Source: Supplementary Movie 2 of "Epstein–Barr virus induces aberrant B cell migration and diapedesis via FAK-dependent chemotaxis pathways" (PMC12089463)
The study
The authors compare human B cells infected with Epstein-Barr virus with uninfected B cells, resting or stimulated in culture, and test how each type behaves in a 3D collagen matrix and at endothelial layers, and which signals are involved.

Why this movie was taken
It is one of a set comparing B cell types in collagen, and shows an uninfected comparison condition. CD19+ B cells from human peripheral blood were cultured with CD40L and IL-4; the chemokine CXCL12 was added on day 4 and the cells were analysed 24 h later. They were embedded in bovine collagen I (1.5 mg/ml; 3 x 10^5 cells/ml according to the figure legend) and kept at 37 °C. The movie is a single greyscale panel that looks like transmitted light; no fluorescent marker is mentioned for it. Images were taken every minute for 15 min on a confocal microscope (16 frames). No clock, labels or scale bar are printed. Cells lie at different depths, so some are out of focus.

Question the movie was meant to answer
Do B cells stimulated with CD40L, IL-4 and CXCL12 change position or shape in collagen over 15 min, and if so, how?

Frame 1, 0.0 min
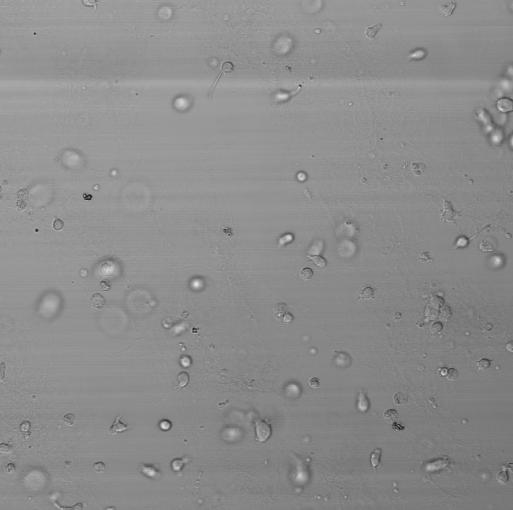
These are primary human B cells given a substitute for T-cell help. CD40L engages CD40 and IL-4 signals through STAT6, and together they are known to turn small resting B cells into larger, dividing blasts that often stick together. CXCL12, added for the last 24 h, acts through CXCR4, a Gi-coupled receptor that can drive actin polymerisation and polarity. With no gradient described, it would be expected to promote random motility more than directed travel, and long exposure may have internalised some of the receptor. In collagen, lymphocytes typically crawl in an amoeboid way: an actin-rich front pushes into gaps between fibres while myosin II contracts the rear, the uropod, with little need for strong adhesion. The movie tests whether this stimulation is enough to make uninfected B cells do that.

At the start the population is mixed. Many cells are round, with no evident front or rear, but a minority are pear-shaped, elongated or angular, and a round cell in the upper field carries a thin process several cell diameters long, possibly a trailing tail or tether. A few cells sit in clusters, and small granular bodies are probably dying cells or fragments. Polarised shape suggests motility but does not prove it; only the following minutes can show displacement.

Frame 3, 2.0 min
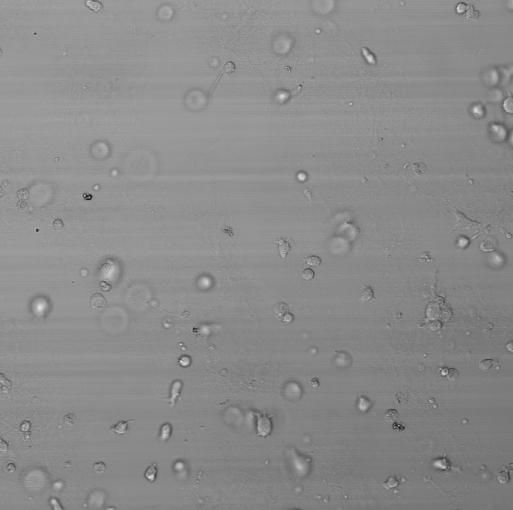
A minority of the stimulated B cells are now crawling through the collagen, while neighbouring round cells and debris stay put, so drift of the gel cannot explain it. Near the top edge, one polarised cell advances about two cell lengths and turns from ragged to a compact spindle; a cell near the bottom travels about as far in a different direction. If these cells are roughly 10 µm across, that is probably near 10 µm/min, in the range known for amoeboid lymphocytes.

Polarity also switches on quickly: in the lower left, a cell still round at 1 min is elongated by 2 min, probably as cortical actomyosin becomes asymmetric. Two touching cells at the right edge separate, so some contacts are loose. A ragged cell on the right shifts by less than a length and draws out into a thin, pointed sheet, probably a broad protrusion; whether it is adhering firmly or about to move cannot be told yet.

The long-tailed cell barely moves, so its process looks more like an anchoring tether, or a fibre lying against it, than the trail of a migrating cell.

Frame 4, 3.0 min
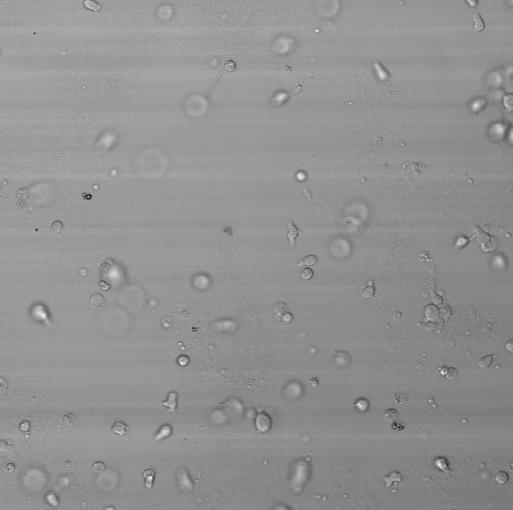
The motile B cells are remodelling their fronts from minute to minute, as expected if actin pushes and actomyosin retracts without long-lived attachments. The spindle cell near the top edge keeps its heading for about another cell length, and a central cell moves about as far in another direction while drawing into a spindle. Persistence without a shared direction fits CXCR4-primed random motility, though this movie cannot isolate CXCL12's contribution.

In the lower left, an elongated cell advances tip-first and grows a side protrusion, probably testing alternative gaps between fibres. An oval neighbour becomes pear-shaped and a round cell gains a pointed process, while an angular cell withdraws its thin process and becomes compact: polarity is gained and lost within a minute. Two cells nearby look waisted, possibly squeezing through pores.

The cell that had spread into a sheet on the right gathers into a narrow body against a round neighbour, more than a length further on. The sheet was therefore a transient protrusion of a crawling cell, not a firm, lasting attachment. Many round cells and the tailed cell stay put.

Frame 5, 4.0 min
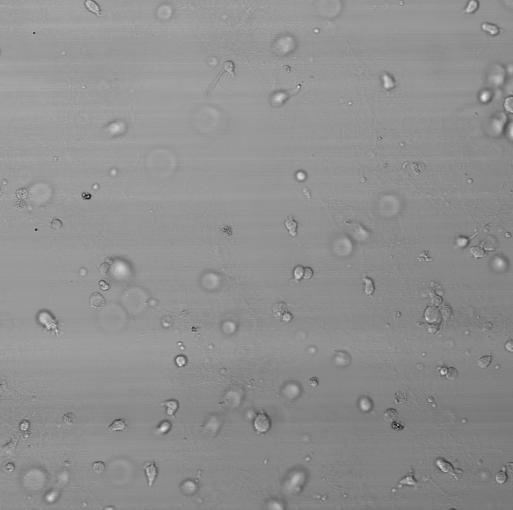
The motile B cells are now mostly turning and reshaping, with steps of about one cell length or less, so crawling seems to alternate with reorientation. Near the upper right corner, a cell moves about a length and swings its long axis almost sideways; near the lower right, a lobed cell shifts similarly and becomes triangular. This probably reflects a new actin-rich front winning over the old one, with myosin II pulling in the loser.

The branched cell in the lower left fits that idea: it draws in its upper end, keeps the side spike and bulges below, but gains little ground. A central spiky cell withdraws its points and becomes pear-shaped.

In the centre, one cell of a touching pair moves from above its partner to beside it without separating, so contact can hold while a cell crawls. A large cell at the left comes into focus with a ragged, finger-bearing end. It shifts toward that end, so the fingers are more likely a protrusive front than a trailing uropod. The tailed cell still stays put.

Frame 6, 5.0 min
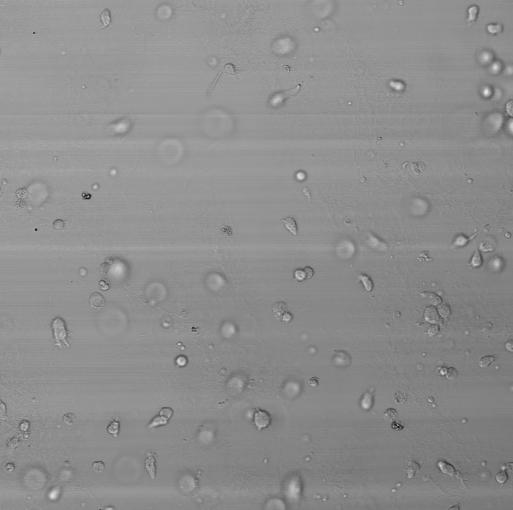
The crawling B cells are still advancing and repolarising, and two now meet without any obvious lasting arrest or recoil so far. In the lower left, the branched cell draws in its spikes and rounds up while its oval neighbour stretches into a wedge; they now touch, the wedge pointing away. Random encounter could explain this, though activated B cells also adhere to one another; the next frames must show whether the contact holds.

The large cell at the left moves on about half its length with its ragged end still leading. Those finger-like projections behave as a protrusive front, probably actin-driven and probing the fibres.

Near the top left, a spindle cell travels about one length and becomes more upright. A round cell in the lower right tapers into a teardrop, and the central pear-shaped cell broadens into a triangle almost in place, so reshaping need not yield displacement. The tailed cell and many round cells still stay put.

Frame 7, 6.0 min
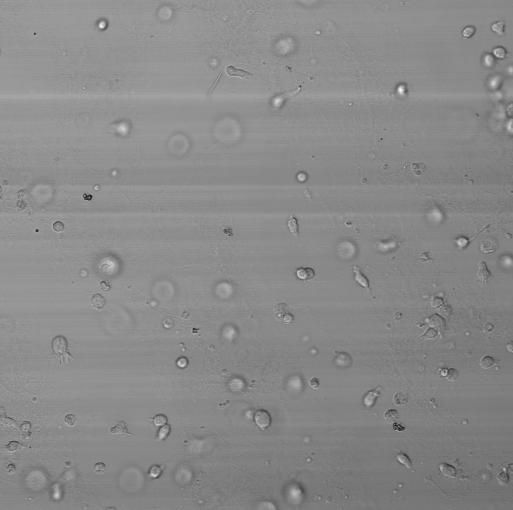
Contact between crawling B cells neither stops them nor drives them apart: the lower-left pair stays touching while the wedge withdraws its point and becomes oval, and the two swing around each other. This fits loose adhesion with each cortex still active, though one minute cannot show stable binding.

The tailed cell has stopped being stationary. Its body stretches away from the thin process, and a gap now appears between them. A new front may have pulled free of a tether, as my earlier idea would allow, but a thin link out of focus could remain.

The large cell at the left again advances about half its length, fingers first, while its rear draws in. This strengthens the protrusive-front reading and suggests myosin-driven retraction. Polarity is also lost: the top-left spindle rounds up.

Several defocused round cells also shift by half to more than one cell diameter, mostly toward the same side. Other equally blurred cells and the in-focus debris stay put, so a bulk shift of the matrix is unlikely; these are probably cells crawling in other planes.

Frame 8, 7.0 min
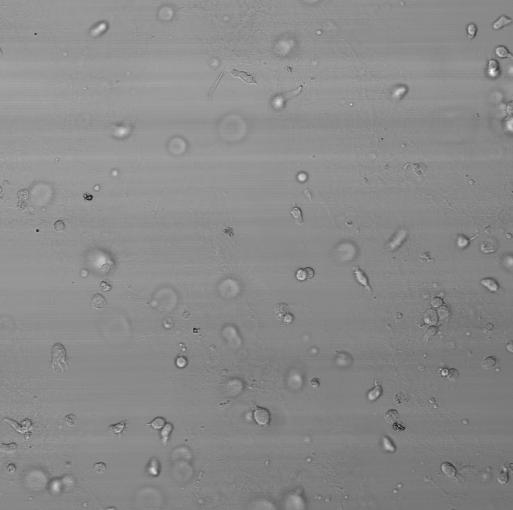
Stimulated B cells that had rounded up polarise again this minute, so rounding looks like a pause in the crawling cycle and not an exit from it. Near the top left, the spindle that rounded up at 6 min stretches into a rod again, and near the bottom a cell that had also become compact lengthens; actomyosin asymmetry has probably re-formed in both within about a minute.

The formerly tailed cell moves further from its thin process, which stays in place as the body becomes long and ragged. That supports release from a tether, although a fine out-of-focus link remains possible.

In the large cell at the left, the body lengthens into its finger-bearing end while the opposite end draws in, as expected if actin-driven protrusion and myosin-driven rear retraction are coupled. Near the lower right, another cell advances more than one length, while its neighbour withdraws a point and rounds.

The lower-left pair still touches, yet both cells extend points away from the contact. Some defocused cells also elongate, which again favours active crawling at other depths.

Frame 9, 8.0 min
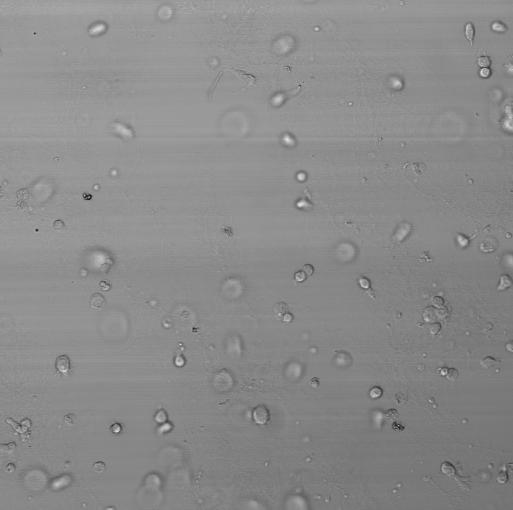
Several crawling B cells pass into a compact phase, probably because contraction outpaces protrusion. In the large cell at the left, the rear draws in while the finger-bearing front barely advances and its fingers shorten. A spiky lower-left cell and a lower-right teardrop become round, and the central-right spindle pulls into a rounded body with a thin tail. Myosin II-driven retraction would explain this, but it is not a general arrest: near the right edge, an oval cell probably advances about one length and becomes triangular.

Cells also appear to crawl through depth: a bright polarised cell appears in the upper centre, where none was in focus a minute ago.

The lower-left pair still touches after withdrawing its points, supporting a contact that lasts minutes. A faint strand now seems to bridge the formerly tailed cell and its process, weakening my view that it broke free; the body itself has thinned or left focus.

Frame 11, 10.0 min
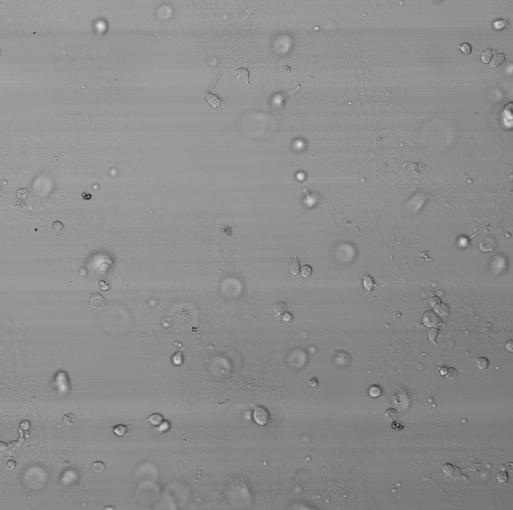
The compact phase was brief in some stimulated B cells but not in all. The lower-left cell that rounded at 8 min becomes a spindle by 9 min and is short and angular again at 10 min, almost in place, whereas the lower-right cell that rounded beside it in time is still a sphere and has not moved. The large cell at the left bends, stretches and advances nearly one length in two minutes while leaving focus. The central-right cell draws in its tail by 9 min and lengthens again, consistent with rear retraction and renewed protrusion.

Contacts remain permissive. In the lower-left and central pairs, the cells pivot around each other; one central partner elongates while its neighbour stays round. Loose adhesion above active cortices would explain this.

A second, polarised cell now occupies the far end of the supposed tether, where no body was visible at 9 min. My single-cell tether reading is therefore doubtful: the process may be this cell's tail, a link between cells or a track it entered from another depth.

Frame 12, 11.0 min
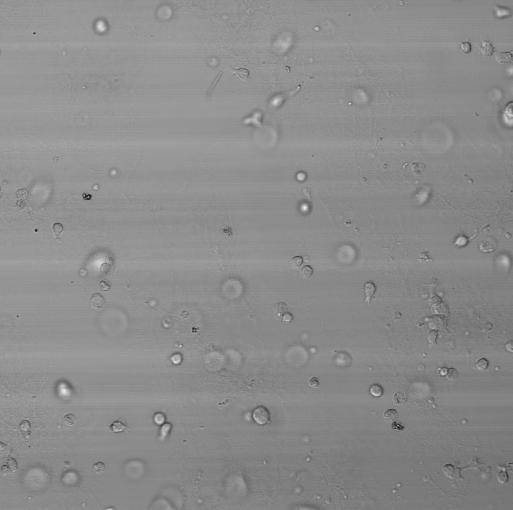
The stimulated B cells keep crawling and repolarising, and one departure bears on the tether question. The polarised cell that sat at the far end of the thin process at 10 min has gone, yet the process keeps its place and shape as a bare rod. The ragged body of the first cell still lies a cell length or two from the other end, so the rod is not the second cell's tail. It may be a collagen bundle, a matrix track or a process the first cell has left behind. A three-pointed cell appears a few cell lengths away, its arms probably competing actin-rich fronts. It could be the departed cell, the bright upper-centre cell that has also left its place, or one arriving from another depth.

Contacts are again reversible: the pair near the upper right corner separates, while the lower-left pair stays touching as one partner extends away. In the central pair, the elongated cell rounds up beside its neighbour.

A round cell at the left and an angular one right of centre become teardrops, probably gathering a rear tail through myosin II contraction, with little displacement so far.

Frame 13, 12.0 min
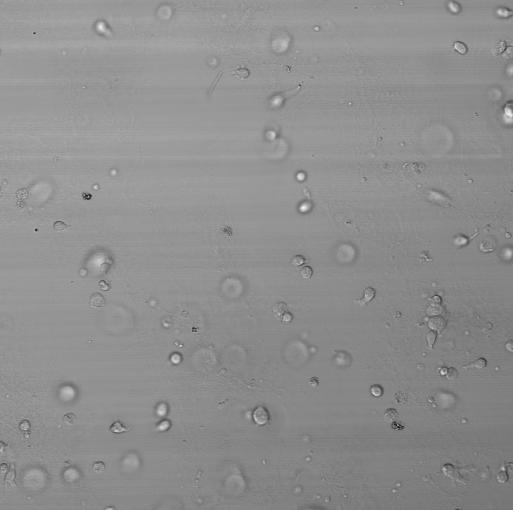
The stimulated B cells are still converting round bodies into front-rear polarity, and they can now be seen to redirect that axis without travelling far. The left-hand cell that became a teardrop at 11 min stretches sideways, its point swinging roughly a quarter turn, while the teardrop right of centre bends its tail around a nearly stationary body. Actomyosin asymmetry is probably being repositioned faster than the cell gains traction. A round cell at the lower right also draws out a long tail within this minute. The large finger-bearing cell at the left does the opposite: it rounds up and blurs, ending its advance in this plane.

The three-pointed cell is gone, and a compact cell lies about one length away; if it is the same one, competing protrusions have collapsed into a single body. Near the upper right corner, a cell advances about a length and touches a neighbour, so contacts form as well as break. The lower-left partners are barely touching now and may be parting.

Both central pairs hold, and many round cells stay put. In-focus debris stays as sharp as before, so cells that blur are more likely moving through depth than lost to focus drift.

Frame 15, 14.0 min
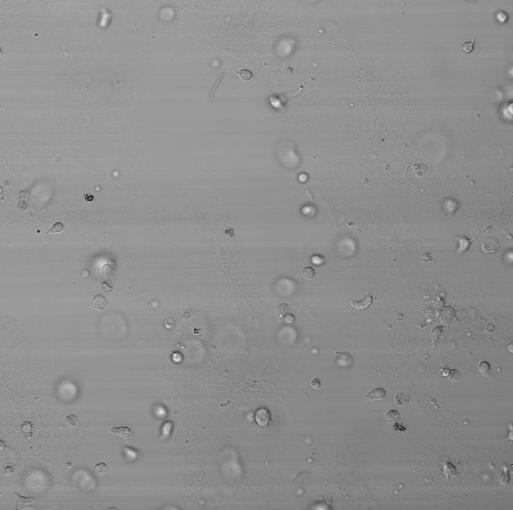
Polarity in these stimulated B cells collapses and re-forms within a minute or two, often on a new axis. The left-hand cell, pointed one way at 12 min, rounds up by 13 min and by 14 min carries a point on nearly the opposite side, as if its actomyosin asymmetry was dismantled and rebuilt. The right-hand spindle rounds up, whereas a round cell at the lower right stays round through 13 min and then becomes pear-shaped. The tailed cell right of centre lengthens, then bends into a crescent, perhaps around a fibre, with only modest displacement.

Contacts remain temporary. The lower-left partners, together since 5 min, show a clear gap at 13 and 14 min. In one central pair, the upper cell flattens against its partner and then moves away, while the other pair holds. In the upper centre, the compact cell seen at 12 min travels nearly two diameters to a bright tailed cell by 13 min and overlaps it at 14 min. The stacked cluster on the right rearranges into a broader, spiky group, probably as several members protrude, but none leaves it.

Near the bottom left, one blurred cell sharpens and becomes pointed while a neighbour blurs further. Opposite focus changes side by side mean that cells are moving through depth.

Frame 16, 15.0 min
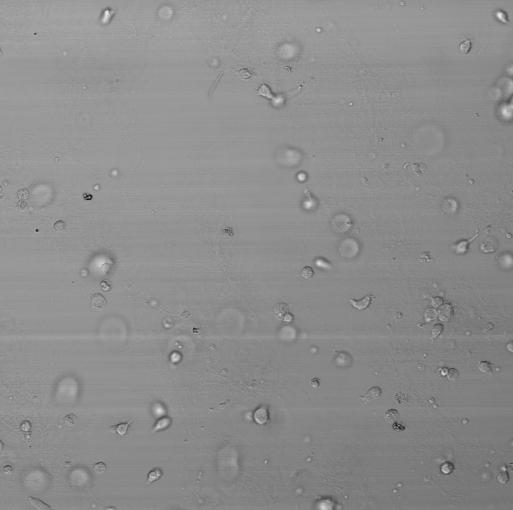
The stimulated B cells end the movie still cycling between round and polarised states, although somewhat fewer of them gain ground per minute than in the first ten minutes. The left-hand cell loses its newly built point and is round again, as does an irregular cell at the lower right, while the angular cell in the lower left becomes spiky and triangular almost in place. The neighbouring lower-left partners close their gap and appear to touch again. Near the bottom left, the pointed cell probably advances about two lengths while coming into focus; a blurred body newly visible right of centre also suggests movement through depth.

In the upper centre, a polarised body now emerges on the far side of the bright tailed cell, still joined to it by a narrow neck. It is most likely the cell that reached it from below at 13 min and has crawled past, so meeting a neighbour did not stop it. The right-hand cluster becomes rounder without dispersing.

Over 15 min, then, these cells change both shape and position: a subset crawls in brief bouts on scattered headings, probably actomyosin-driven, while many barely move. Without an untreated comparison here, CXCL12's share stays unknown.

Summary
CD40L and IL-4 give primary B cells a substitute for T-cell help; in mouse B cells, anti-CD40 with IL-4 is known to induce spreading, motility and aggregation (PMC5410582). CXCL12 can prime actin dynamics through CXCR4. Elsewhere, leukocytes crawl in an amoeboid way as short-lived actin-rich protrusions lead and myosin II retracts the rear (PMC9869768). The shape changes here fit that cycle, although neither protein is imaged.

At 0 min round cells and a polarised minority coexist. By 2–3 min some crawl in different directions while neighbouring cells and debris stay put. From 4 min turning and reshaping alternate with short advances. The large left-hand cell travels about three lengths by 11 min, led by finger-like projections while its rear draws in, then rounds up and leaves focus. A cell on the right crosses several lengths and reaches the edge of the field by 9 min. Several cells round up near 8 min; some repolarise within two minutes, another only at 14 min. From 11 to 15 min points form, collapse and reappear on new axes. Contacts form and break throughout, without stopping all movement. Many cells remain round and nearly stationary, so motility is intermittent and uneven across the population.

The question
Yes: a subset of these B cells changes both position and shape within 15 min. The movie answers this descriptive question clearly, but its cause only partly. Displacement is plainest at 2–3 min and in the large left-hand cell at 0, 4, 7 and 11 min. Repeated rounding and repolarisation are clearest at 7–10 and 12–15 min. Headings are widely scattered, with a weak excess toward one side that one field cannot explain. Cells leaving focus make some tracks, and the true motile fraction, uncertain. In the paper's companion movies, resting B cells stay mostly round and still, whereas CD40L/IL-4 cells without CXCL12 also polarise and crawl. Tracked objects moved more than about half a cell diameter in roughly 25% of one-minute steps here, 15% with CD40L/IL-4 alone and 9% at rest. CXCL12 is thus not required for crawling and may increase it, but one field per condition cannot prove that. Actomyosin involvement remains inferred.

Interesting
First, polarity often yields little travel. The angular lower-left cell reshapes at 0, 4, 7, 11 and 15 min almost in place. Poor traction or confining pores could explain this. I am confident of the uncoupling, unsure of the cause. Imaging actin, myosin II and collagen together, while varying pore size or blocking integrins, would test it.

Second, two lower-left cells that start several lengths apart meet at 5 min and stay close to 15 min while both reshape and pivot. They are separate before, so they are not fresh daughters. LFA-1/ICAM-1 adhesion, or confinement in the same gap, could keep them together. A visible gap at 13–14 min argues against firm binding. 3D imaging and adhesion blockade would help.

Third, the thin rod beside the initially tailed cell keeps its place after that cell's body shifts, and after a second cell visits its far end at 10 min and leaves. The first cell's ragged body stays nearby to 15 min. The rod could be a shed cell process or collagen; I am unsure. Membrane labelling with collagen reflection would distinguish these.

